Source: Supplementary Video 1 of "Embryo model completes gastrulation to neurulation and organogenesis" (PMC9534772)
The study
The authors mix three kinds of mouse stem cells in microwells and let them assemble into embryo-like structures called ETiX embryoids: embryonic stem (ES) cells, trophoblast stem cells, and ES cells transiently expressing GATA4 (to act as extraembryonic endoderm). They culture these for up to 8 days, the last day in rotating bottles, and compare them with natural mouse embryos of about E8.5.

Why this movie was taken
It is a live recording of one ETiX embryoid at day 8, to look at the living structure rather than fixed, stained samples. It is a single view in transmitted light, apparently bright-field; no fluorescent marker is described, and the orange tint is not a reporter. The exact cell lines are not stated for this movie; most structures in the study used wild-type CD1 cells plus CD1 ES cells with inducible Gata4. No labels, clock or scale bar are visible; frame interval and magnification are not given. About half of the frames are duplicates.

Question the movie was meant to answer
What movement, if any, does a living day 8 embryoid show, where is it, and what is its pattern over time?

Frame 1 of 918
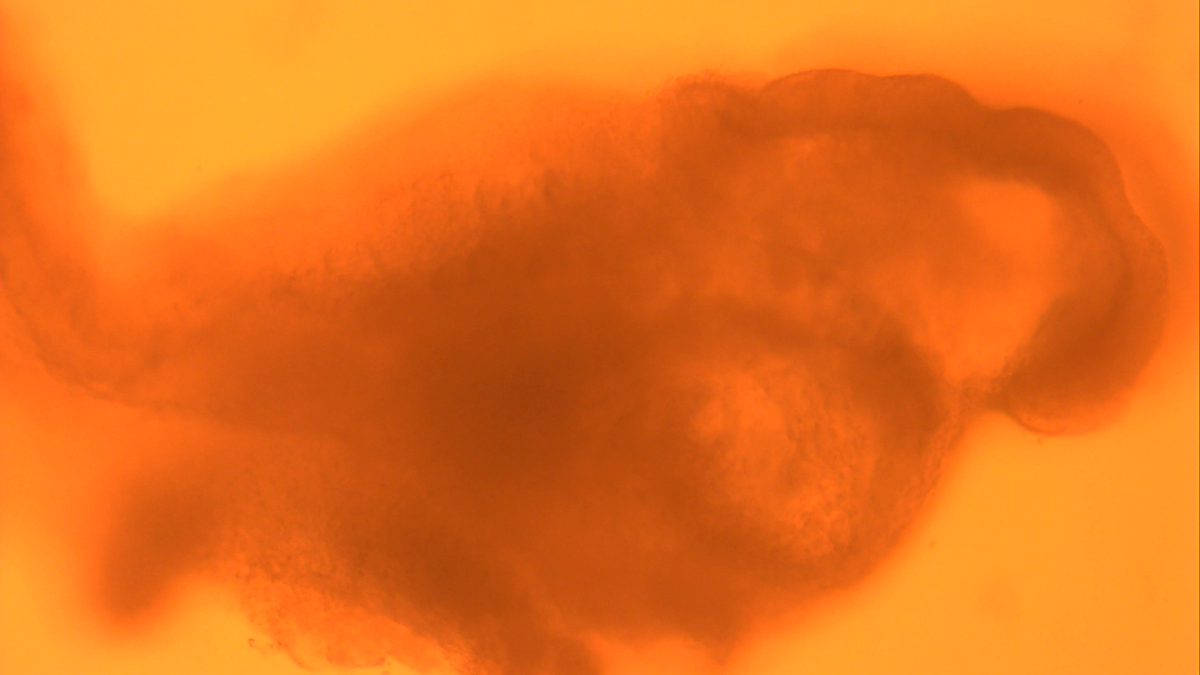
This embryoid was assembled from three stem cell types, and by day 8 it has built a body with distinct regions, comparable to a mouse embryo of about E8.5. The ES cells should form the embryo proper, while the trophoblast stem cells and GATA4-expressing cells supply extraembryonic partners and signals. At one end, a thick, scalloped epithelium arches around a paler space; it is probably the neuroepithelium of the head folds enclosing a brain cavity or head mesenchyme. Beneath it bulges a rounded, thin-walled chamber with a denser rim and a pale, granular interior, which sits where the heart and pericardial region should lie. The dense middle is probably trunk, narrowing toward the presumed tail, with looser, ragged tissue on the underside that may be yolk sac-like membrane. Contrast here reflects tissue thickness and scattering, so these identities rest on position and shape.

In natural embryos at this stage, cardiomyocytes in the linear or looping heart tube already contract rhythmically: spontaneous action potentials spread through coupled cells, and calcium entry drives sarcomere shortening. The movie tests whether any tissue here does the same. A single frame cannot show beating; it shows only an organised, apparently intact structure with a plausible heart region at rest or at an unknown phase.

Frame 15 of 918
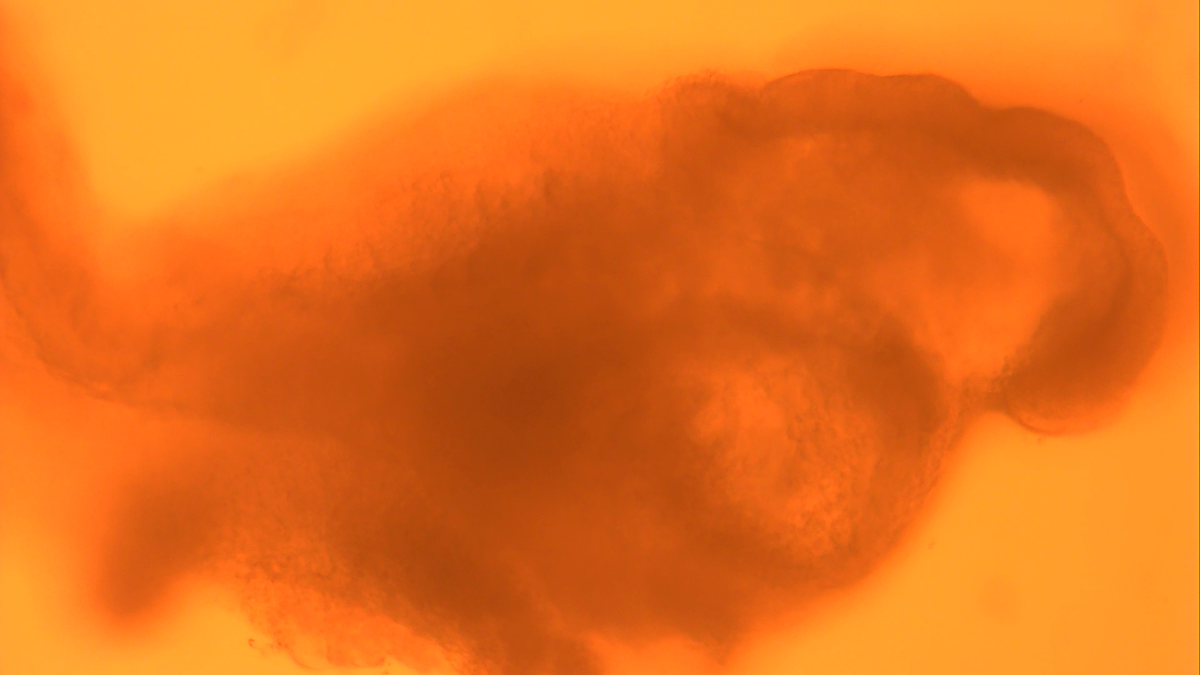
The presumed heart chamber settles very slightly over this interval, while the rest of the body holds still. Its granular interior shifts by a faint amount from frame 1 onward, and the shift gets smaller with time rather than larger. The head epithelium, its cavity and the narrow junction between head and chamber keep their positions, so drift of the whole embryoid is an unlikely cause.

A slow, fading adjustment would suit tissue finishing a relaxation that began before the recording, as early cardiomyocytes clear calcium and the wall recoils to its resting length. The change is close to the limit of what can be detected, however, and a small focus difference within this thick tissue could look similar. There is no squeeze and return here, so neither a beat nor a rhythm is established. The stillness of the head suggests that any active movement is confined to the chamber.

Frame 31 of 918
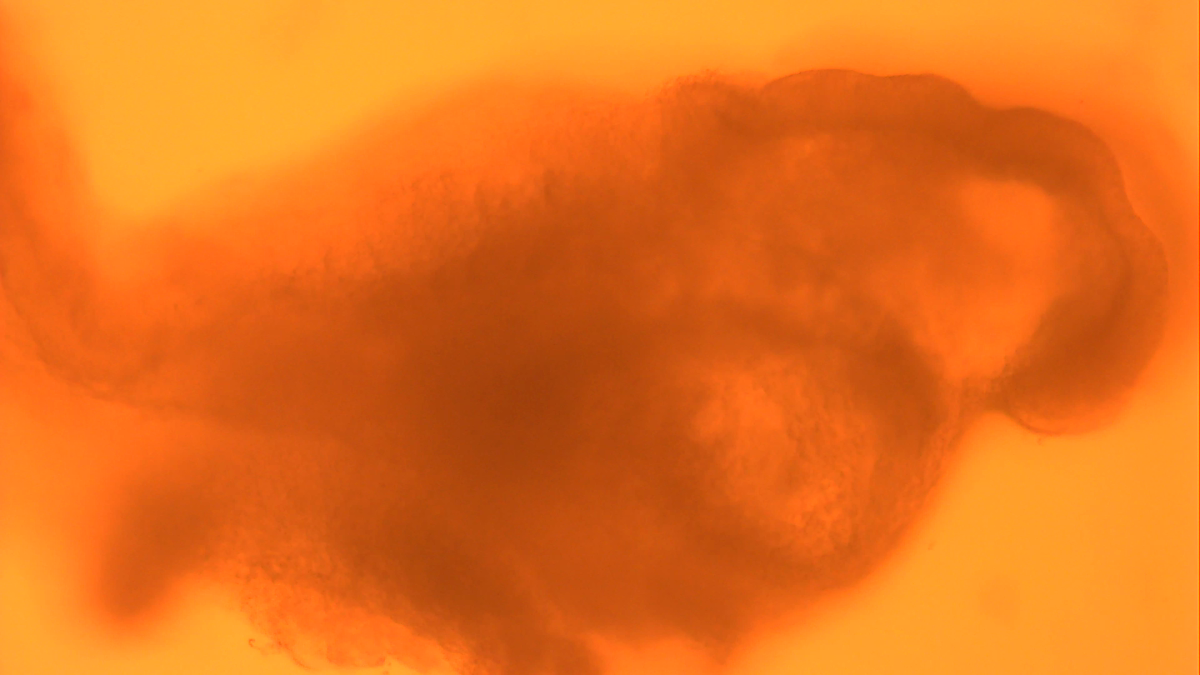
The presumed heart chamber stays at rest through this whole interval. After the last trace of settling, up to about frame 20, its granular lining and the dense wall facing the head keep the same form through frame 31, and the differences between frames are no larger than image noise. The head epithelium and the head-chamber junction also hold their places.

Stillness alone cannot separate resting from inactive tissue. Early cardiomyocytes may rest for a long time between action potentials, while their pacemaker cells slowly approach threshold, so a quiet stretch of this length does not argue against a beating heart. It does argue against slow growth or drift, which would have moved the chamber's texture steadily. Trunk and tail show no movement of their own, so nothing yet suggests activity anywhere in the body.

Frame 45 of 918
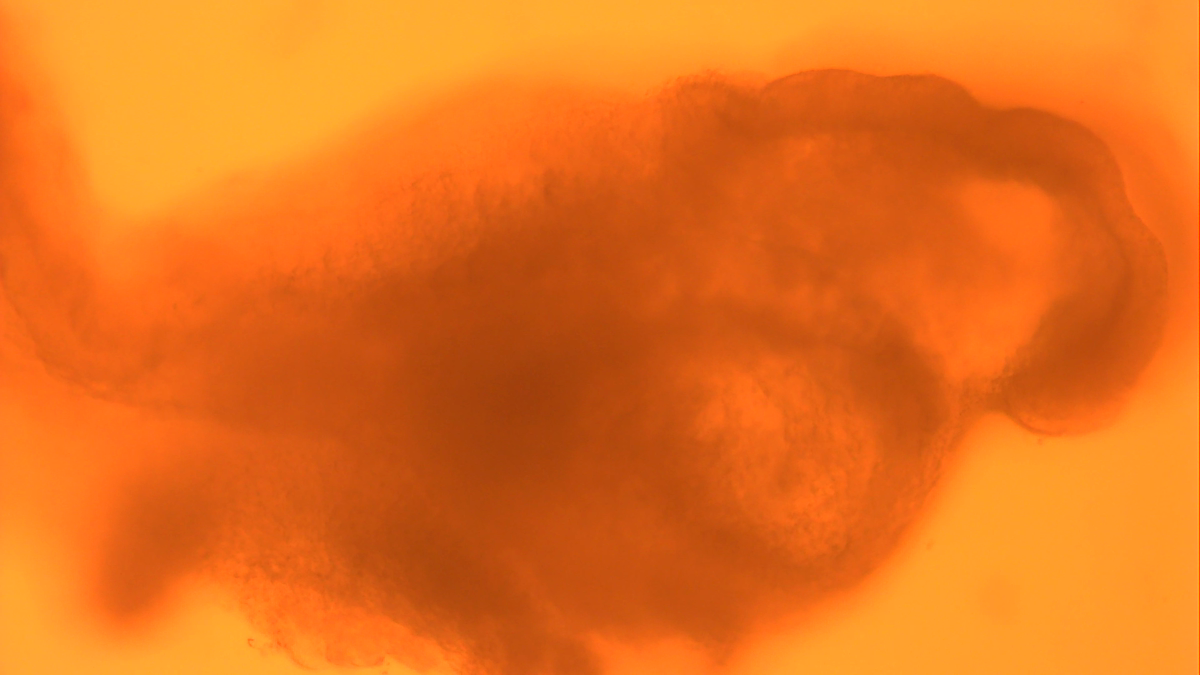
The presumed heart chamber makes its first clear movement at the end of this interval, a quick local deformation that starts from complete rest. Its granular lining is unchanged through frame 41. Between frames 41 and 45 the granules are displaced and blurred together, a dark patch strengthens in the centre, and the outer wall on the side away from the head pushes outward by about 1% of the chamber's width. The head-chamber junction, the head and the trunk show no visible movement.

A change this abrupt, after some forty still frames, would suit cardiomyocytes that fire together and shorten as calcium enters. Growth or drift would be slower, and a focus change would affect the head as well. The outward push of the outer wall could mean that an inner heart tube thickens, swings or displaces fluid inside a thin pericardial covering, but this view cannot separate the layers. No return has been seen yet, so it is not known whether the movement reverses or repeats.

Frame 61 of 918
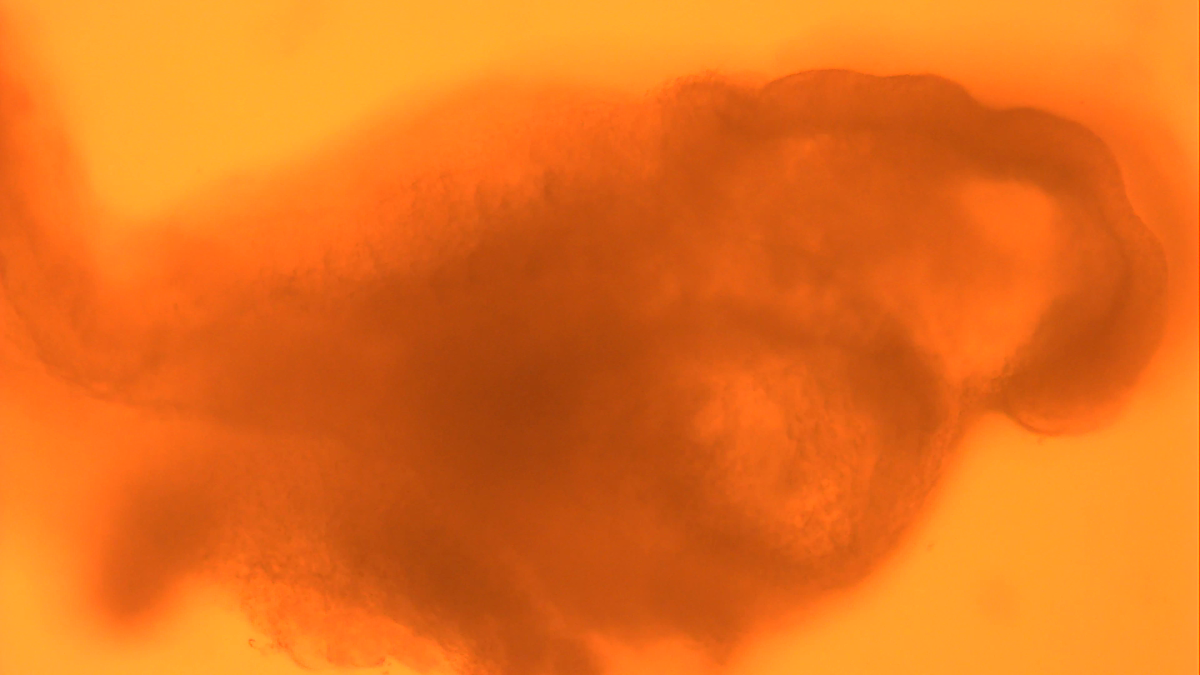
The presumed heart chamber completes one full deformation and return, which looks like a single beat. The granular lining is most displaced and the central patch darkest near frames 47 to 51, while the pale interior's border lets more light through. The outer wall on the side away from the head stays pushed out until about frame 51. The lining is then halfway back by about frame 54 and close to its resting arrangement by frames 59 to 61.

The movement runs out in about four frames and spends about ten frames beyond its halfway point, then fades slowly. That shape would suit cardiomyocytes that shorten together as calcium enters and relax more gradually as calcium is pumped away, so the brief displaced state is probably the contraction. Return to the same arrangement argues against drift, growth or a focus slip, which should leave an offset. The head and trunk show no visible movement. One cycle does not establish a rhythm, and no fluid flow is visible.

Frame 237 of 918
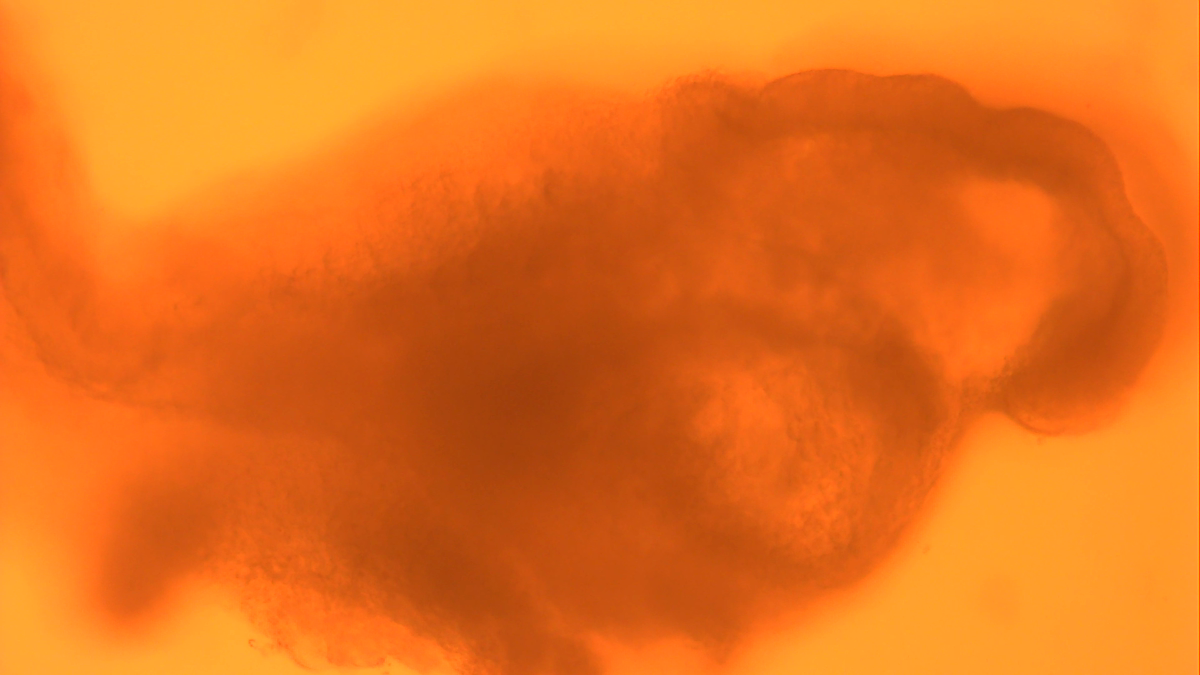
The presumed heart chamber now behaves like rhythmically beating tissue, because it makes three more of the same brief deformation and return. These peak near frames 107, 167 and 227, after the one near 49, so the cycle is about 58 to 60 frames long. Between events the lining rests for some 40 frames with no smaller movement. In the last one the lining is still at rest at frame 217, starts to move by 219, is most displaced near 227, and has nearly recovered by 237.

Cardiomyocytes that fire together, shorten and relax would explain these equal, reversible events better than growth or drift. Each one also bulges the outer wall away from the head by about the same small amount, so the covering is moved by the tissue inside it. The head shifts toward the chamber by less than a pixel at each event, more likely a passive tug than activity of its own. The chamber keeps its resting size and outline. Nothing here shows fluid being pumped.

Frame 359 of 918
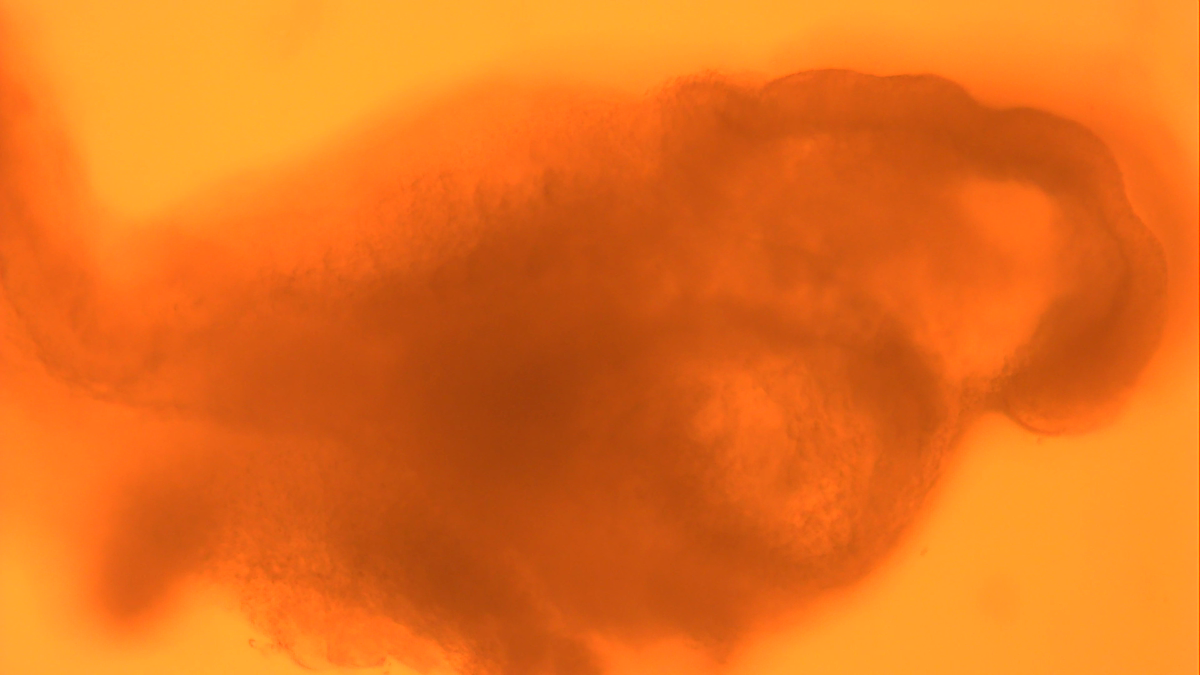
The presumed heart chamber beats twice more, with little change in its resting form, as expected if early myocardium is firing spontaneously. The deformations peak near frames 283 and 345, and the lining rests from about 295 to 335 between them. In the second, the lining starts to move at about 337, is most displaced at 343 to 347, has largely returned by 351, and is nearly at rest by 359.

These starts lie about 58 and 61 frames after the ones before them, so the interval is steady without being identical. Coupled cardiomyocytes paced by a dominant group of cells would beat like this, each beat waiting for the pacemaker to depolarise slowly to threshold. No real time can be given to the interval.

The chamber's resting outline, head epithelium and trunk match frame 237. The movement therefore remains local and reversible, without visible remodelling or spread. The brief displaced phase is probably the shortening, and whether fluid moves remains unclear.

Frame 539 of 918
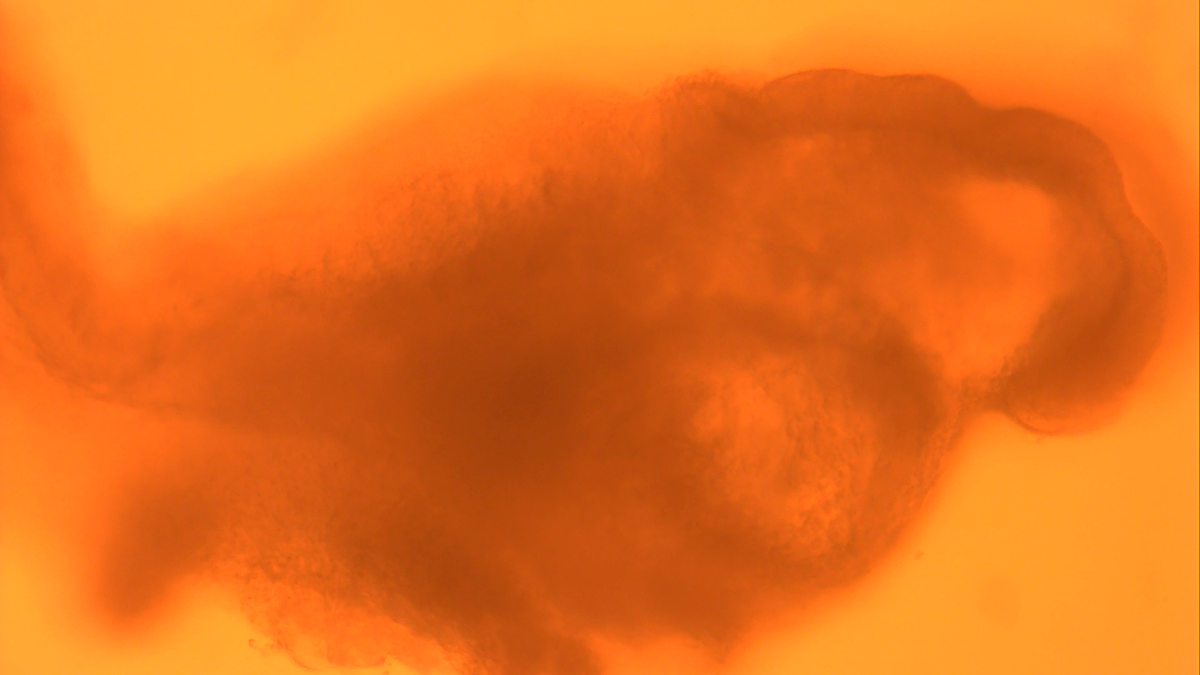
The presumed heart chamber beats three more times, so the early myocardium is probably still active without obvious fatigue or change in form. The deformations peak near frames 405, 467 and 527. The latest sequence shows the order clearly. The granular lining holds still from frame 479 to 519, starts to move by 521, is most displaced and shows the dark central patch near 527, is still well displaced at 531, and has largely settled back by 539.

This long quiet phase and short shift would suit cardiomyocytes that slowly depolarise to threshold, shorten together as calcium enters, then relax as calcium is pumped away. The starts are about 60, 65 and 59 frames apart. One interval is thus several frames longer than its neighbours while the beat itself keeps the same duration, which would suit a small variation in the pacemaker's approach to threshold.

The chamber's resting outline matches frame 359, and the head and trunk show no visible movement, so focus drift or whole-body movement is less likely. No fluid flow is visible.

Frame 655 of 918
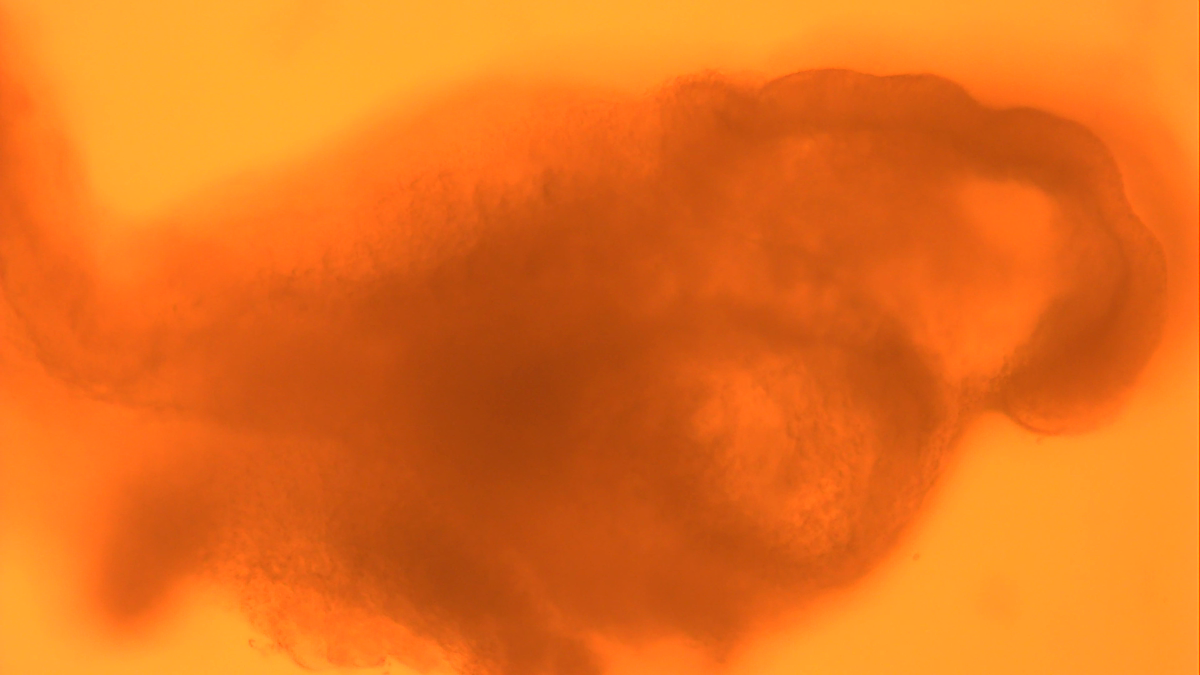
The presumed heart chamber keeps the same form and beats twice more, so the early myocardium is probably still paced and still recovering fully between beats. The deformations peak near frames 585 and 643, each starting about 58 frames after the one before. From about frame 600 to 635 the granular lining holds still. It starts to move by 637, is most displaced with the dark central patch near 643, is mostly back by 651, and only a trace of the displacement is left at 655.

The lining is undisturbed between these two events, so no faster beat is hidden between them. A stable interval would suit a dominant pacemaker region exciting electrically coupled cardiomyocytes, but no spreading wave of shortening is visible.

The outer wall bulges as far in these beats as in the earlier ones, and the chamber's resting outline, head epithelium and trunk match frame 539. This argues against weakening, growth, swelling or drift. The brief displaced phase is probably contraction, but whether it pumps fluid remains unresolved.

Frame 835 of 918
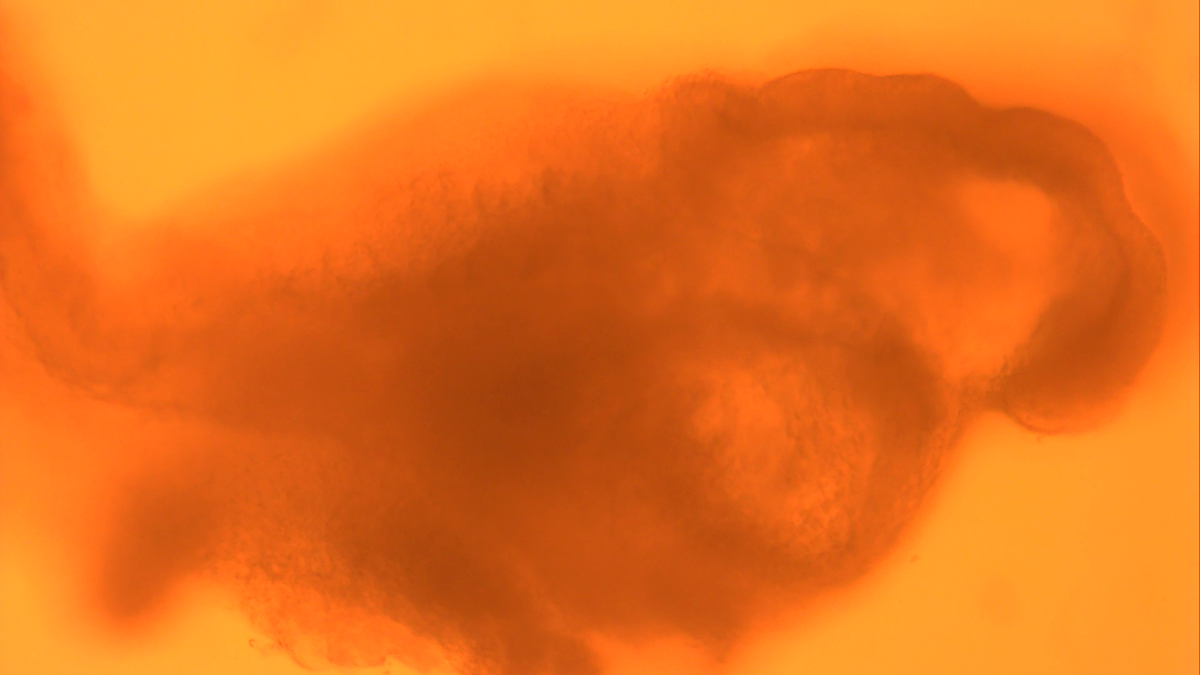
The early myocardium is probably still beating at the same pace and strength, with no sign of tiring late in the recording. The presumed heart chamber deforms and returns three times, with peaks near frames 703, 765 and 825. In the last of these its granular lining holds still from about frame 783 to 815, starts to move by 817, and is most displaced with its dark central patch at 823 to 827. By 835 the lining has largely recovered, though a trace of the displacement remains.

The starts are about 59, 62 and 60 frames apart, and each beat bulges the outer wall away from the head by the same amount as before. Such steady repetition would suit a dominant pacemaker region driving electrically coupled cardiomyocytes, with enough calcium removal between beats for full relaxation. Passive drift would not keep returning the tissue to the same state.

The chamber's resting outline, head epithelium and trunk match frame 655, so the activity neither spreads nor visibly remodels the tissue. Real-time rate and any fluid flow remain unresolved.

